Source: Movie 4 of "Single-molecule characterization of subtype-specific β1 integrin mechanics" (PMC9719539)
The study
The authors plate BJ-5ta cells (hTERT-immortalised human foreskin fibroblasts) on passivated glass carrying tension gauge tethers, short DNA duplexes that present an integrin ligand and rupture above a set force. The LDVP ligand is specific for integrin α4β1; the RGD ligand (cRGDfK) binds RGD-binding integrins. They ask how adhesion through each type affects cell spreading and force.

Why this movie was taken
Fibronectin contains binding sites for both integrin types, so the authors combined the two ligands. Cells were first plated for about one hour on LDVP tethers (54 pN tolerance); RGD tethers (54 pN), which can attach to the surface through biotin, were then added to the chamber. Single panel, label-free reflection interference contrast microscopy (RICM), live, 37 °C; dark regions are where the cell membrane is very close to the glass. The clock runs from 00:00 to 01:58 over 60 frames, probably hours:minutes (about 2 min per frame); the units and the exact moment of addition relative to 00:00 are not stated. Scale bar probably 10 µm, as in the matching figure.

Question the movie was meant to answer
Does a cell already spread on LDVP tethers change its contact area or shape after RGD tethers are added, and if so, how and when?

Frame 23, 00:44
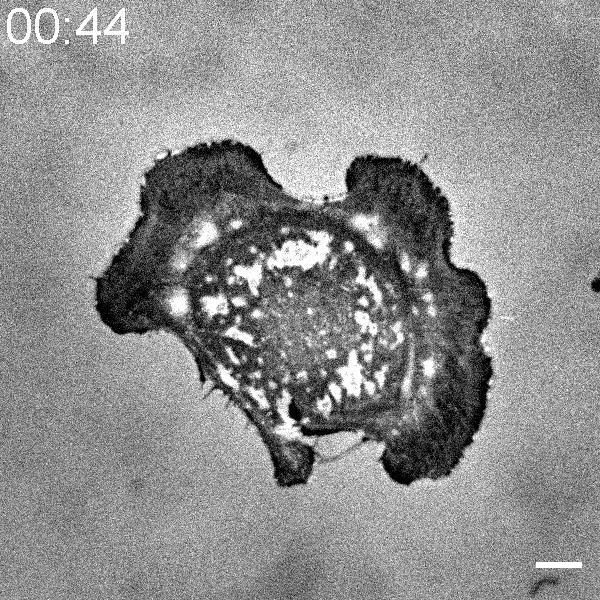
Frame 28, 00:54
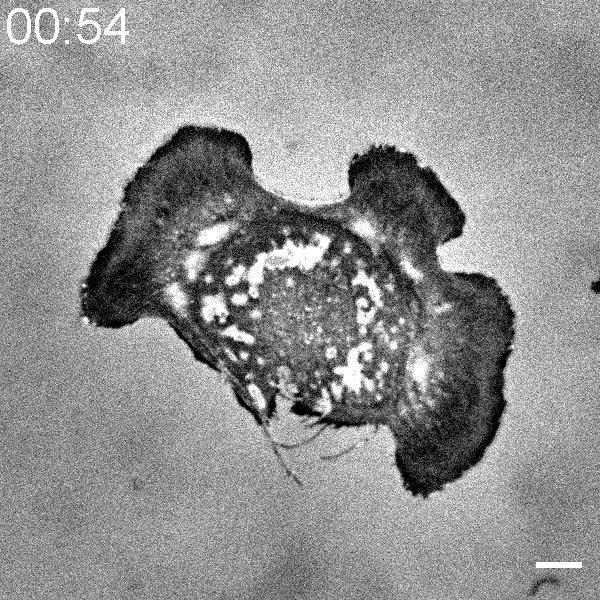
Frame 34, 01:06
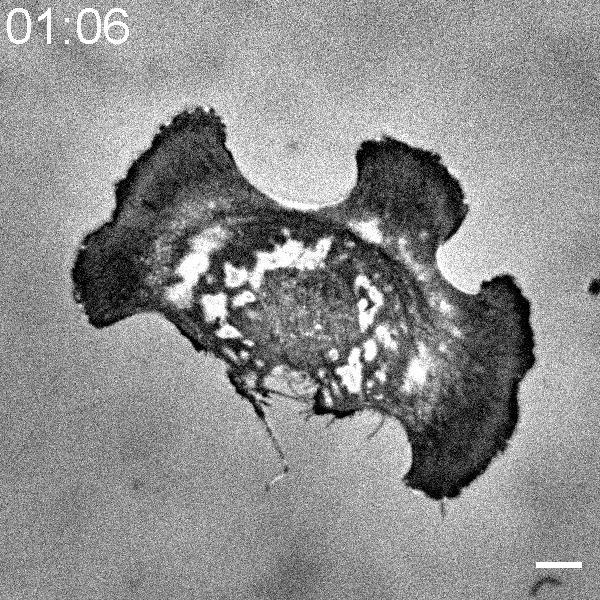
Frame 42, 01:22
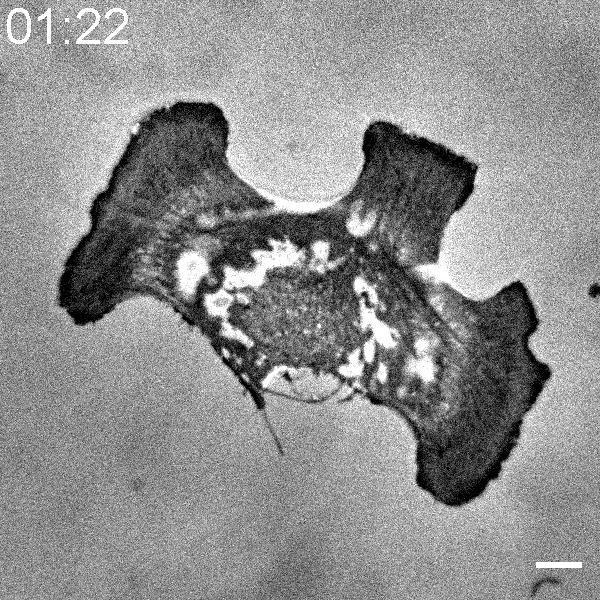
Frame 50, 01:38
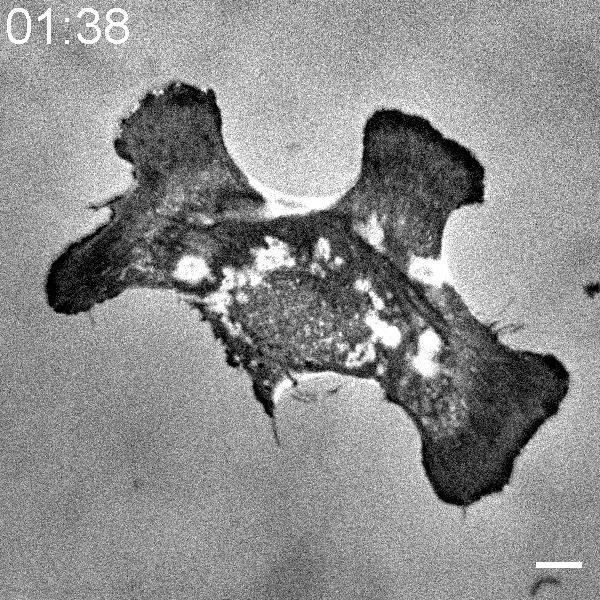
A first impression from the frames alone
Retraction between the fans stalls near the original LDVP footprint border, except beside the cleft. Seen: the margins between fans retract from about 00:36. By eye, the upper notch base then holds for about an hour close to where the 00:00 edge lay, and the right-hand notch base stays a few micrometres outside it, while the fans keep advancing. Only the side with the cleft retreats well inside the old footprint. Inference: contact made before the expansion may resist peeling more than contact added later, either because α4β1/LDVP bonds are less loaded or because a mature actin ring sits there. The alternative is that the thick cell body and nucleus set the limit. This differs from the summary's idea that the older contacts are the ones being peeled, and suggests that outcome may be confined to the cleft side.

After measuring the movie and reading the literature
Retracting cell edge slows near its old outline
In one fibroblast given a second adhesive ligand, the cell edges between growing fans pulled back fast and then slowed, often near the cell's earlier outline, but most of them went on to pass well inside it, so the old outline was not a barrier.

What cannot be tested comes first. This is one cell. Its old outline, its central ring and the time at which retraction slows all coincide, and no other movie adds RGD to a pre-spread cell. Cause is therefore open.

The cell had spread on LDVP tethers, and RGD tethers were added at 00:00 (Fig. 2e, same cell). It expanded and became lobed. The first reader held that edges between lobes stall at the old outline, except beside the cleft, because older contact resists peeling.

The upper notch does nearly stall: from 5 µm outside to 1.5 µm in about 14 min, then 2.6 µm more over 74 min, while a neighbouring fan advances about 15 µm. It creeps across the outline rather than stopping. Elsewhere the claim fails. The right notch sat 7-9 µm outside and then became a lifted pocket. The lower-left flank, mostly away from the cleft, ends 5-8 µm inside. Of 31 directions not held outside by fans, 8 end within 2 µm of the outline and 23 pass more than 2 µm inside.

What survives is slowing. Of 26 directions with a fast-to-slow switch, 13 switch within 2 µm of the outline, a peak that falls to 1 or 0 if the outline is displaced 8 µm. But 16 of the 26 also switch between 00:40 and 00:56, so a single retraction episode could explain much of it. At matched times the edge moves no slower inside the old contact than outside it, which goes against resistance to peeling. These directions are neighbouring samples, not repeats.

Two positional readings remain. Added RGD is excluded from under a spread cell (Supplementary Fig. 3c), so the outline should be a ligand border. It is also the rim of the thick central zone. Cells on RGD alone, with no LDVP footprint, still form fans with concave actin-lined edges (Supplementary Fig. 2) and a round central zone that margins approach (Movie 5, one cell, by eye). I favour this ordinary lobing, at about even odds. Those cells do not show an hour-long hold, so the ligand border keeps a 15-20% chance.

The nucleus is not the general stop: the upper margin stays about 21 µm from its centre, the bottom reaches about its edge. The nearest opened paper, PMC8391736, describes circular concave edges between adhesions. New, if anything, is only the concentration of slowing near a former outline in one cell. The paper passages and figures viewed do not report it.

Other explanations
1. Ligand border (about 20%). Added RGD tether is excluded from under a spread cell (Supplementary Fig. 3c, another cell), so the old footprint should be LDVP-only. FOR: 13 of 26 switches within 2 µm of the outline. AGAINST: 23 of 31 directions end well inside; at matched times speed inside is not lower than outside; no ligand image of this cell.

2. First reader's version, older contact resists peeling except at the cleft (about 8%). AGAINST: same counts, plus the non-cleft lower-left flank passes 5-8 µm inside and the upper edge creeps through. No force, integrin or actin signal here.

3. Timing alone, one cell-wide retraction episode that ends near 00:50 (about 15% as the sole cause; part of the best reading). FOR: 16 of 26 switches in 16 min. AGAINST: right notch opens about 00:52 and the bottom collapses at 00:52-00:60, later than the rest.

4. Nucleus as general stop (under 5%). AGAINST: upper margin stays about 21 µm from a nearly stationary nuclear centre; the bottom reaches about the nuclear edge.

5. RICM or measurement artefact (under 5% for the upper stall). The dark edge is the contact edge; overhanging membrane lies beyond it at the upper notch, and the right base is a lifted pocket. Drift is too small.

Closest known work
Nearest: PMC8391736 (opened, passages): circular invaginated actin arcs between adhesion sites, radius = line tension / surface tension, rising with spanning distance. Same: concave circular edges between anchored regions. Differs: micropatterns, no earlier footprint.
PMC7463699 (opened, passages): spreading fibroblasts go from round to polarised with stable concave non-protruding edges. Differs: one ligand, no old outline.
PMC2535565 (opened, passages): abrupt change of actin flow at an inward-festooned boundary ending at adhesions. Differs: flow, not margin retraction.
PMC9719539 (source, opened): same cell, no retraction analysis.
Left as new: only that, in one cell, slowing concentrates near a former contact outline. No match found in a limited title-and-abstract search.

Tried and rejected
First segmentation included the bright halo, replaced. Masks leak in bright patches after frame 32, so radial kymographs were used. Movie 5 automatic tracing returned search-limit values and is not used. Kinks at 250-305 deg fit poorly (rms above 1 µm) and three of them count among the 13; with well-fitted directions only, 10 of 13 lie within 2 µm, but these are two stretches, top and lower left. Movies 1-3 have no fans suited to this test.

